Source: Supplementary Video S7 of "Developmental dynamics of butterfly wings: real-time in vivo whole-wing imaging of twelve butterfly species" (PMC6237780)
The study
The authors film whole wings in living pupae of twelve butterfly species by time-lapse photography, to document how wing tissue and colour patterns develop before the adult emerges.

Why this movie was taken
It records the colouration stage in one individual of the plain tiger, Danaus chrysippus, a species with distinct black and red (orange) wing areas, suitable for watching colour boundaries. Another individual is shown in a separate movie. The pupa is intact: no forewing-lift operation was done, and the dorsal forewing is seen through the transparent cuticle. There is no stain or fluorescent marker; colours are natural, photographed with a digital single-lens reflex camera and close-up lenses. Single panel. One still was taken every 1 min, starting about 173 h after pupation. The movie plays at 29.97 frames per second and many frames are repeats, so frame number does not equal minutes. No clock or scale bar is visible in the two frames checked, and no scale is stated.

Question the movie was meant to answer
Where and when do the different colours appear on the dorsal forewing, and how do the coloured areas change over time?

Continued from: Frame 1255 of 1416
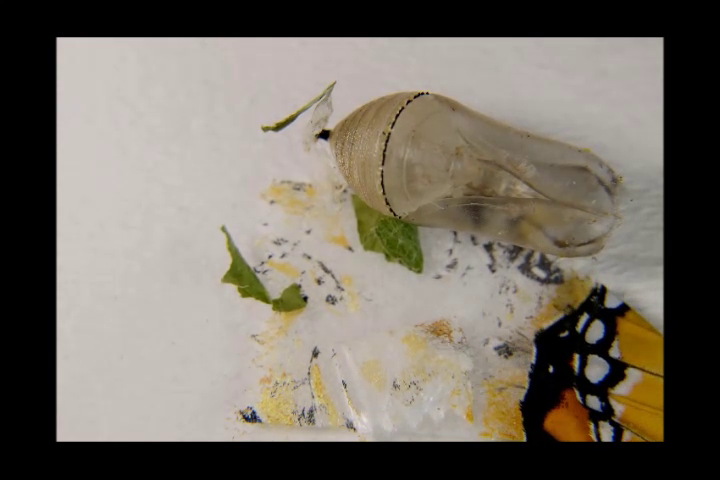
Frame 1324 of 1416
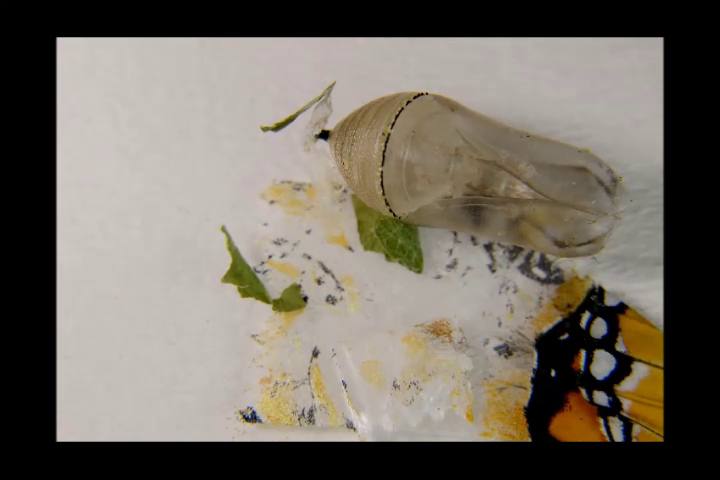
The butterfly stays at rest and makes only a small adjustment of its wings. The yellower wing surface, probably the hindwing underside, draws back slightly across the deeper orange one, so the orange beside its white spots widens. Most of this happens early, then the wings nearly hold still for the rest of an interval of at most about 69 minutes.

This relative sliding shows two overlapping surfaces that can move separately, so my remark at frame 1255 that they travel nearly together holds only approximately. The small shift probably comes from thoracic muscles or a change of stance, though passive settling is possible with the body out of view. The angular outer edge persists, which still doesn't separate damage from incomplete expansion. Wing stiffening may be continuing, but nothing here measures it.

The newly exposed orange was already finished pigment, uncovered rather than made. White, black and orange keep their boundaries on each wing. The scale deposits and empty case are unchanged, while the stain beside the wing becomes only slightly yellower, so little new fluid seems to be reaching it.

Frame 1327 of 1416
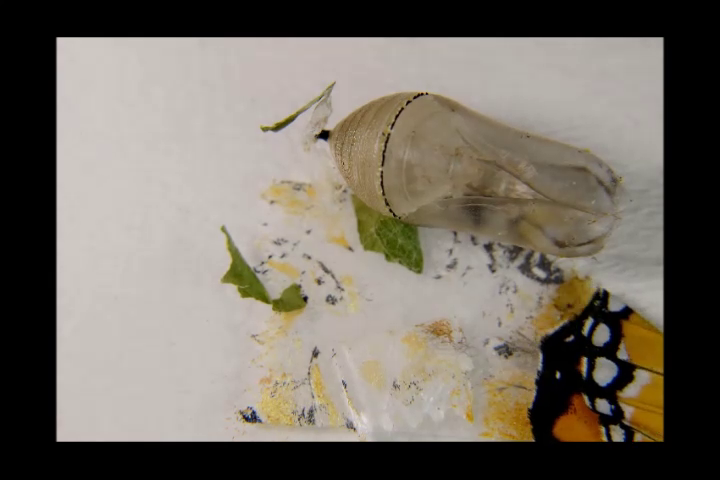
The butterfly makes another small wing adjustment, probably using its thoracic muscles or shifting its stance as it rests. Both wings draw a little away from the empty case early in the interval, then hold. They move along different paths: the deeper orange wing, probably the forewing, shifts mainly away from the deposits, while the yellower wing slides more along its margin. The white-spotted edge therefore covers part of the orange that the last adjustment exposed, and the orange sliver beside the white bars narrows.

This partial reversal, within about three minutes at most if stills are one minute apart, makes the passive settling I allowed for at frame 1324 less likely, since settling should continue one way. Each sheet keeps its outline and spots while sliding, which fits wings firm enough to move as units, though stiffness itself is not measured. The narrower orange is only re-covered, and no pigment boundary moves.

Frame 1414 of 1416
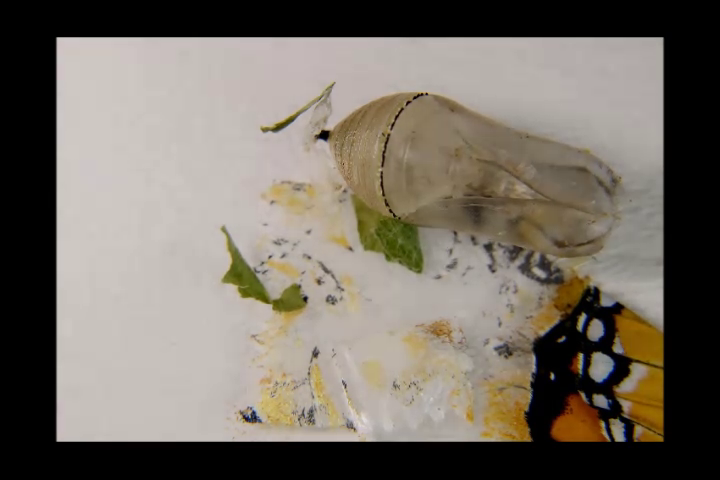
The butterfly is still resting and makes two small wing adjustments before going almost motionless. Early on, both wings shift slightly toward the empty case, and their margins cover a little more of the scale deposits. The yellower wing then draws back a little, so more of the deeper orange wing shows beside the white bars, and both nearly hold for the second half of an interval of at most about 87 minutes. These steps probably come from thoracic muscles or a shift of stance. Longer stillness would fit wings left undisturbed while their cuticle hardens, but hardening is not measured, and the hidden body could still be partly held by adhesive.

The notched outline persists, so damage, overlap or incomplete expansion remain open. Only the overlap changes: white, black and orange keep their boundaries on each wing. As the movie ends, this supports the earlier reading that pigmentation was completed inside the pupal case, with dead scales now able to be lost but not recoloured.

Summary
Each wing scale is made by one cell, which fills it with pigment and then dies. At about 173 h after pupation the plain tiger's forewing is cream, but the subapical band and a spot are already faintly paler than the future black tip, and this contrast grows slowly. Orange becomes detectable at about frame 391-400 in the discal cell and the compartments behind it. The tip darkens faster from about frame 406 and is nearly black by 480. By frame 583, the outer margin and the costal side of the discal cell are black too. Orange and black then deepen, as the abdomen darkens.

From about frame 1045 the white elements, then the orange, then the abdomen brighten, and the abdomen lengthens, probably as air replaces fluid beneath the case. The butterfly, probably a male, emerges between frames 1111 and 1117. One hindwing is still curled at 1120, and the wings are broad and nearly flat by 1123. They later make only small movements, while a stain, probably meconium, spreads beside them.

At one still per minute with repeats, the movie covers at most about 23.6 h after its start, unless stills were omitted. Exact event times are therefore uncertain.

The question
The movie answers this partly. It shows order and place well: orange starts slightly before black, in the discal cell and the compartments behind it; black then streaks and fills the tip and margin. The costal side of the orange darkens next, and the base colours late (583–751). The band and spots never fill with black. The visible edge of the orange retreats across the discal cell (445–751), then partly returns when the wing brightens (1045–1108), so boundary movement is a mixture of pigment and optics.

Exact hours, pigment chemistry and single-scale behaviour are not resolved. In the paper's other plain tiger movie, orange shows in the rear compartments before the discal cell, so the exact starting place may vary.

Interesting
1. The pale band is visible from the first frame, long before obvious pigment, and also precedes colour in the paper's other plain tiger movie. Its scales may be more opaque, while future black scales let the body show through. I am fairly confident of the observation, moderately of the cause. Electron microscopy of staged band and neighbouring scales could test this.

2. The orange discal cell darkens from the costa backward between frames 445 and 751, yet dark orange-red reappears over much of its rear before emergence. The lasting costal black is probably melanin, alone or over ommochrome. The reversible part is probably wetting or dark tissue behind, because the unpigmented band dims and brightens at similar times. Dissected, staged wings, imaged wet and dry, with single-scale pigment extraction, could separate these.

3. A basal patch brightens abruptly at about frame 853, well before the general brightening (1045–1108), while the beaded row loses its gold and ends black on the empty case. Local entry of air and drying of the cuticle could explain these; I am fairly confident of air in the general brightening, less of the other two. Optical coherence tomography could locate air under the case, and rewetting dissected wings and shed cuticle should reverse the optical changes.

